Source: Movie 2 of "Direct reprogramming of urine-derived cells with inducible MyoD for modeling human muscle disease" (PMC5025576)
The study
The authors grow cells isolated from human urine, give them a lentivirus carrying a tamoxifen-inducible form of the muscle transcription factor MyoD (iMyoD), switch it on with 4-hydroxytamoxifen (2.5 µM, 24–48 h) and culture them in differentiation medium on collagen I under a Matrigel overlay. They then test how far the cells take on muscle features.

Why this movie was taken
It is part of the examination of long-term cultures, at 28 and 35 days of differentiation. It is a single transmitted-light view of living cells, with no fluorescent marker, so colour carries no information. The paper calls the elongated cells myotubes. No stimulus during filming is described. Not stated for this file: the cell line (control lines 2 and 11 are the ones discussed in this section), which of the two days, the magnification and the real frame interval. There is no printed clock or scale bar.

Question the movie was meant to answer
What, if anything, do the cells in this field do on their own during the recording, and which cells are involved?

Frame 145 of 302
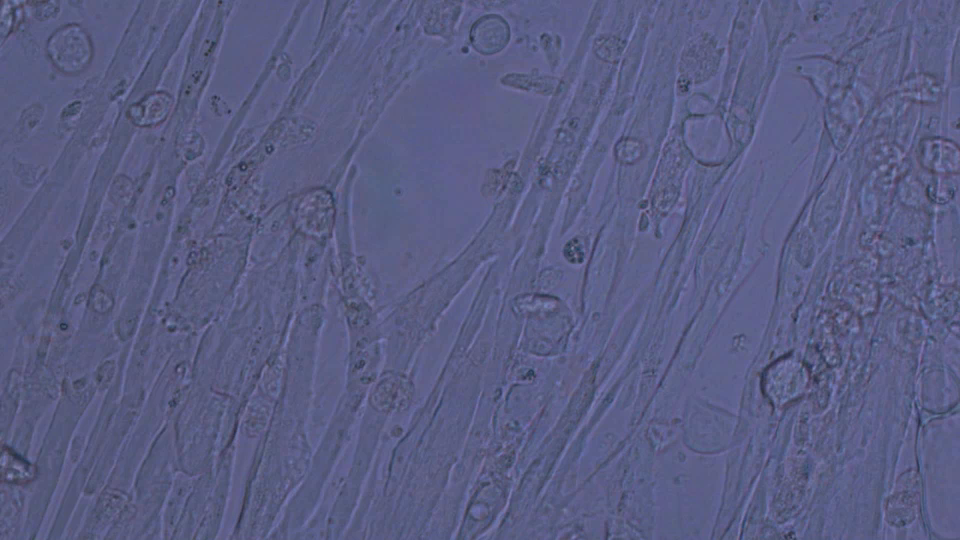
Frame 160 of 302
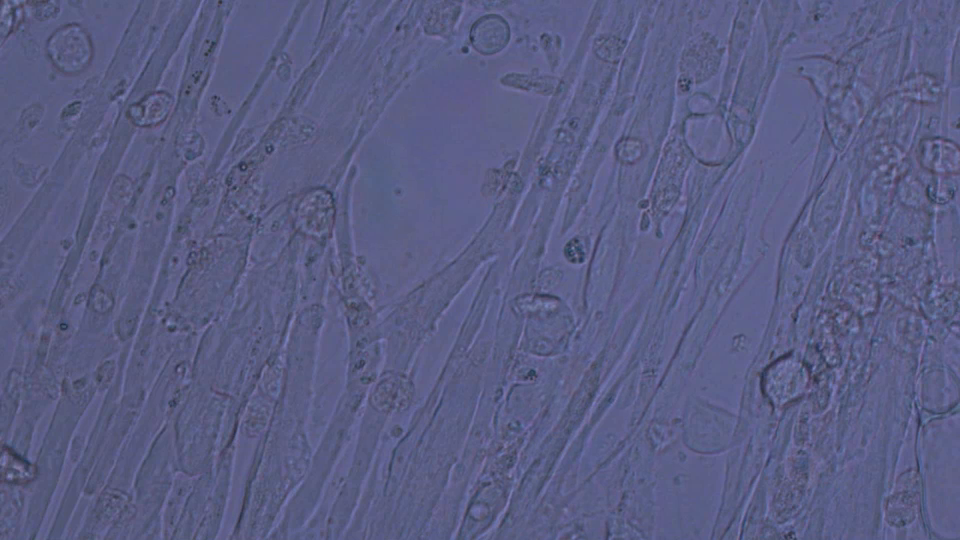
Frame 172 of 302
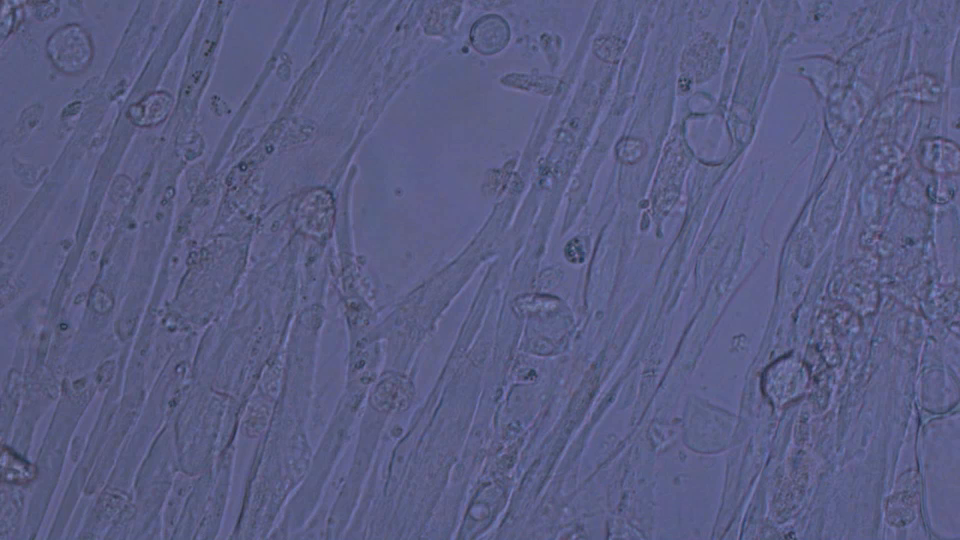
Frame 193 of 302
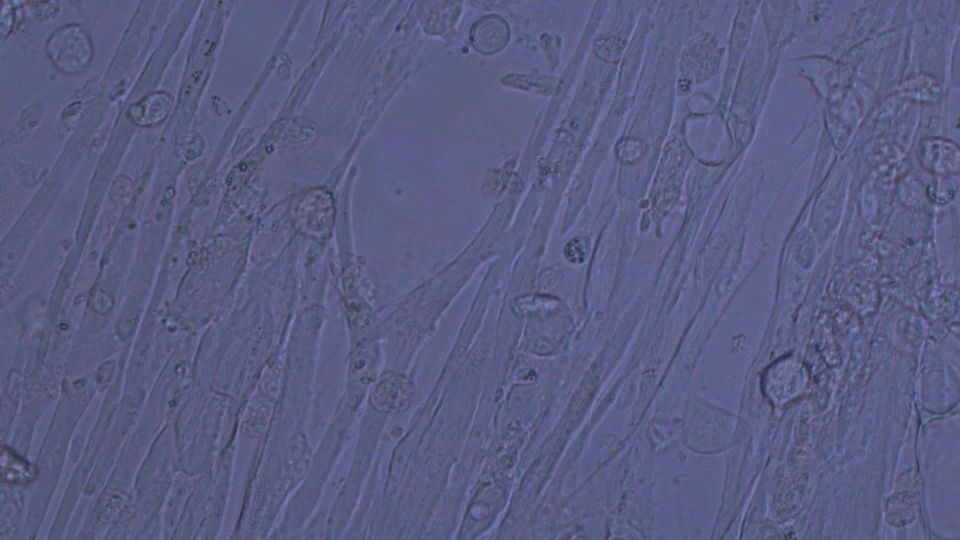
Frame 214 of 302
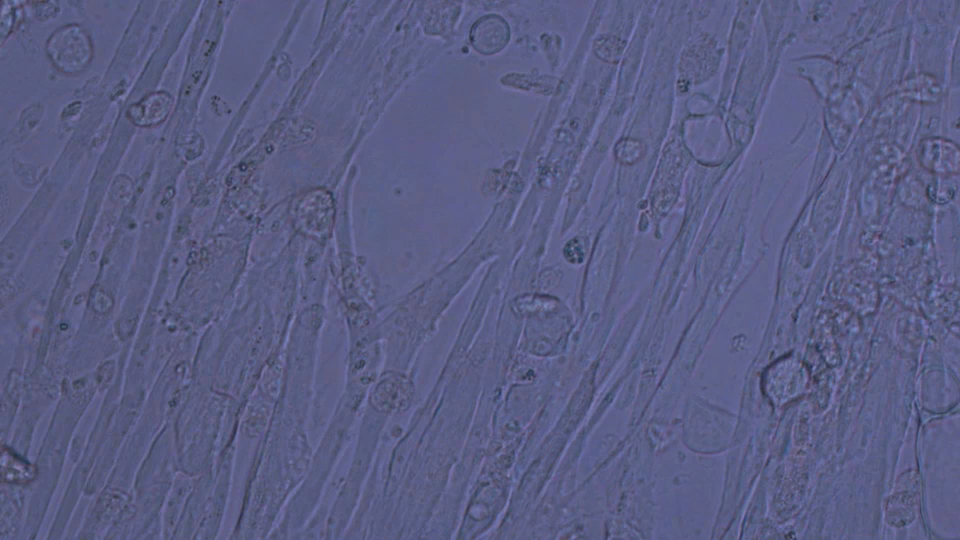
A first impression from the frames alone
The twitch rhythm slows steadily over the second half. Timing each pull from its first detectable movement in the notes gives onsets at about 25, 53, 87, 117, 143, 174, 210, 248 and 293. The intervals are about 28, 34, 30, 26, 31, 36, 38 and 45 frames: irregular at first, then longer in every cycle after frame 143. Pull size does not clearly fall, so the trigger seems to slow while the contractile output holds. That separates pacing from force. Possible causes, all inference, are cooling or light exposure on the stage, slow inactivation of the membrane pacemaker current, slower refilling of calcium stores, or spontaneous bursts that start and wind down. Eight intervals are few, and frame numbers are not real time.

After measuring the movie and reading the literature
Muscle cell twitches grow sparser without getting weaker
In one short clip, a band of muscle-like cells made from urine cells twitches nine times with pauses that on the whole get longer while the pulls do not weaken, but there are too few beats and no real clock, so this may be ordinary wander of the rhythm.

One band of elongated cells twitches on its own, running from about (720, 50) to (480, 520), with a weaker strand at lower right. Still patches elsewhere, including the hexagonal body and a floating ring, do not follow it. All 8 patches tracked on the band show the same nine pulls. The capped, vacuolated body moves about 1 pixel; the fibre edge beside it moves about 2 and is the better marker.

What does not hold comes first. The claim that pauses lengthen 'in every cycle' is beyond this file: the picture mostly updates every two to three frames, so 33.9, 35.6 and 37.0 cannot be separated, and only 3 of 7 changes exceed 3 frames. The slowing is absent from the other movie, which twitches 19 times every 15.2 frames. Nor is the twitch unchanged. Over all patches its top widens from 5.4 to 9.0 frames (rho 0.93), though lower levels do not widen significantly, and pull size rises with the preceding pause (rho 0.90). These measurements weaken the idea that pacing changes while contraction stays constant. Fuller relaxation during longer pauses could explain the second.

What remains is an overall lengthening. Intervals are 26.6, 33.9, 29.8, 26.1, 33.9, 35.6, 37.0 and 43.5 frames, averaging 29.1 and then 37.5. The rising trend survives leaving out any one interval (rho 0.70 to 0.94), but without the last its p value is 0.08. Pulls do not weaken: 1.86 to 2.13 pixels at the edge.

Shuffling gives p = 0.02 for the trend. However, it was chosen after looking, and if neighbouring intervals resemble each other such a trend appears by chance 9 to 32% of the time. I favour ordinary wander of the rhythm (50%). Stage cooling or light (25%) gains from the wider twitch tops. True pacemaker slowing or a fading burst (18%) stays open. Movie 1 has much the same update pattern with an even beat, so uneven playback is unlikely. None of these causes was tested; that needs timestamps, minutes of recording, controlled temperature and light, and calcium or voltage.

The paper reports spontaneous twitching at 28 and 35 days. I found no rhythm in the Methods and passages read, Figs 2, 3 and 4, or Additional file 3. The nearest work opened is PMC5095645, on spontaneous bursts in nerve-free rat myotubes. What is left as new is one timed example, in one bundle, in MyoD-converted urine cells; it is minor.

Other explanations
1. Stage cooling, light or loss of CO2 buffering, about 25% (raised after). For: longer pauses together with a wider twitch top (70% width 5.4 to 9.0 frames), as cooling would give (established knowledge). Against: widths at 50% and 30% do not rise significantly; Movie 1 does not slow. Untested: the Methods give incubator temperature for culture but I found no filming conditions in the passages read.
2. True pacemaker slowing, store refilling or the tail of a burst, about 18%. For: pauses lengthen without weaker pulls; pull size follows the preceding pause (rho 0.90), compatible with fuller recovery, but also simply with fuller relaxation before the next beat. In nerve-free rat myotubes, membrane voltage sets the rate of subthreshold potentials. Against: no calcium or voltage data, no end of burst seen.
3. Uneven frame sampling or editing, about 5%. For: wider twitch tops. Against: Movie 1 has the same length and shares 59 of the 72 update positions found here, yet is even; a stretched clock would widen all levels alike, but edge width at 50% goes only from 8.3 to 9.7 frames.
4. Mechanical fatigue, about 2%. For: slower relaxation at the top. Against: pulls do not shrink.

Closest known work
Nearest opened: PMC5095645 (passages). Same: self-triggered, synchronous, bursty activity in nerve-free myotubes, with the rate of subthreshold potentials changed by membrane voltage. Differs: rat, electrical, no beat-by-beat lengthening at undiminished stroke found in the passages read. Left as new: only a single timed example in MyoD-converted human urine cells.
PMC4574010 (passages): pig myotubes with 'regular spontaneous contractions', movies to 60 days; no interval trend found.
PMC6190753 (passages): mouse myotubes contract without nerves through spontaneous calcium variation; no slowing found.
PMC4672046 (passages): human stem-cell myotubes with action potentials; no interval analysis found.
PMC10229783 (passages): MyoD-converted urine cells; no twitch rhythm found.
PMC9189389, PMC5760720 (not opened; abstracts): spontaneous contraction of human myotubes.

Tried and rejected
Rejected on test: compression refresh mistaken for beats; stage drift, focus or brightness change; an independent rhythm in the lower-right strand (same nine beats; half-rise within about 0.5 frame except the second, about 2 frames late, one update). Weakened but not excluded: uneven sampling. Withdrawn from my first version: that twitch width was steady and that pull size did not depend on the preceding pause; both held for the edge alone but not for all patches. Streaks in the variance map away from the bundle look like slow background shading and were not analysed. True timestamps were not available.

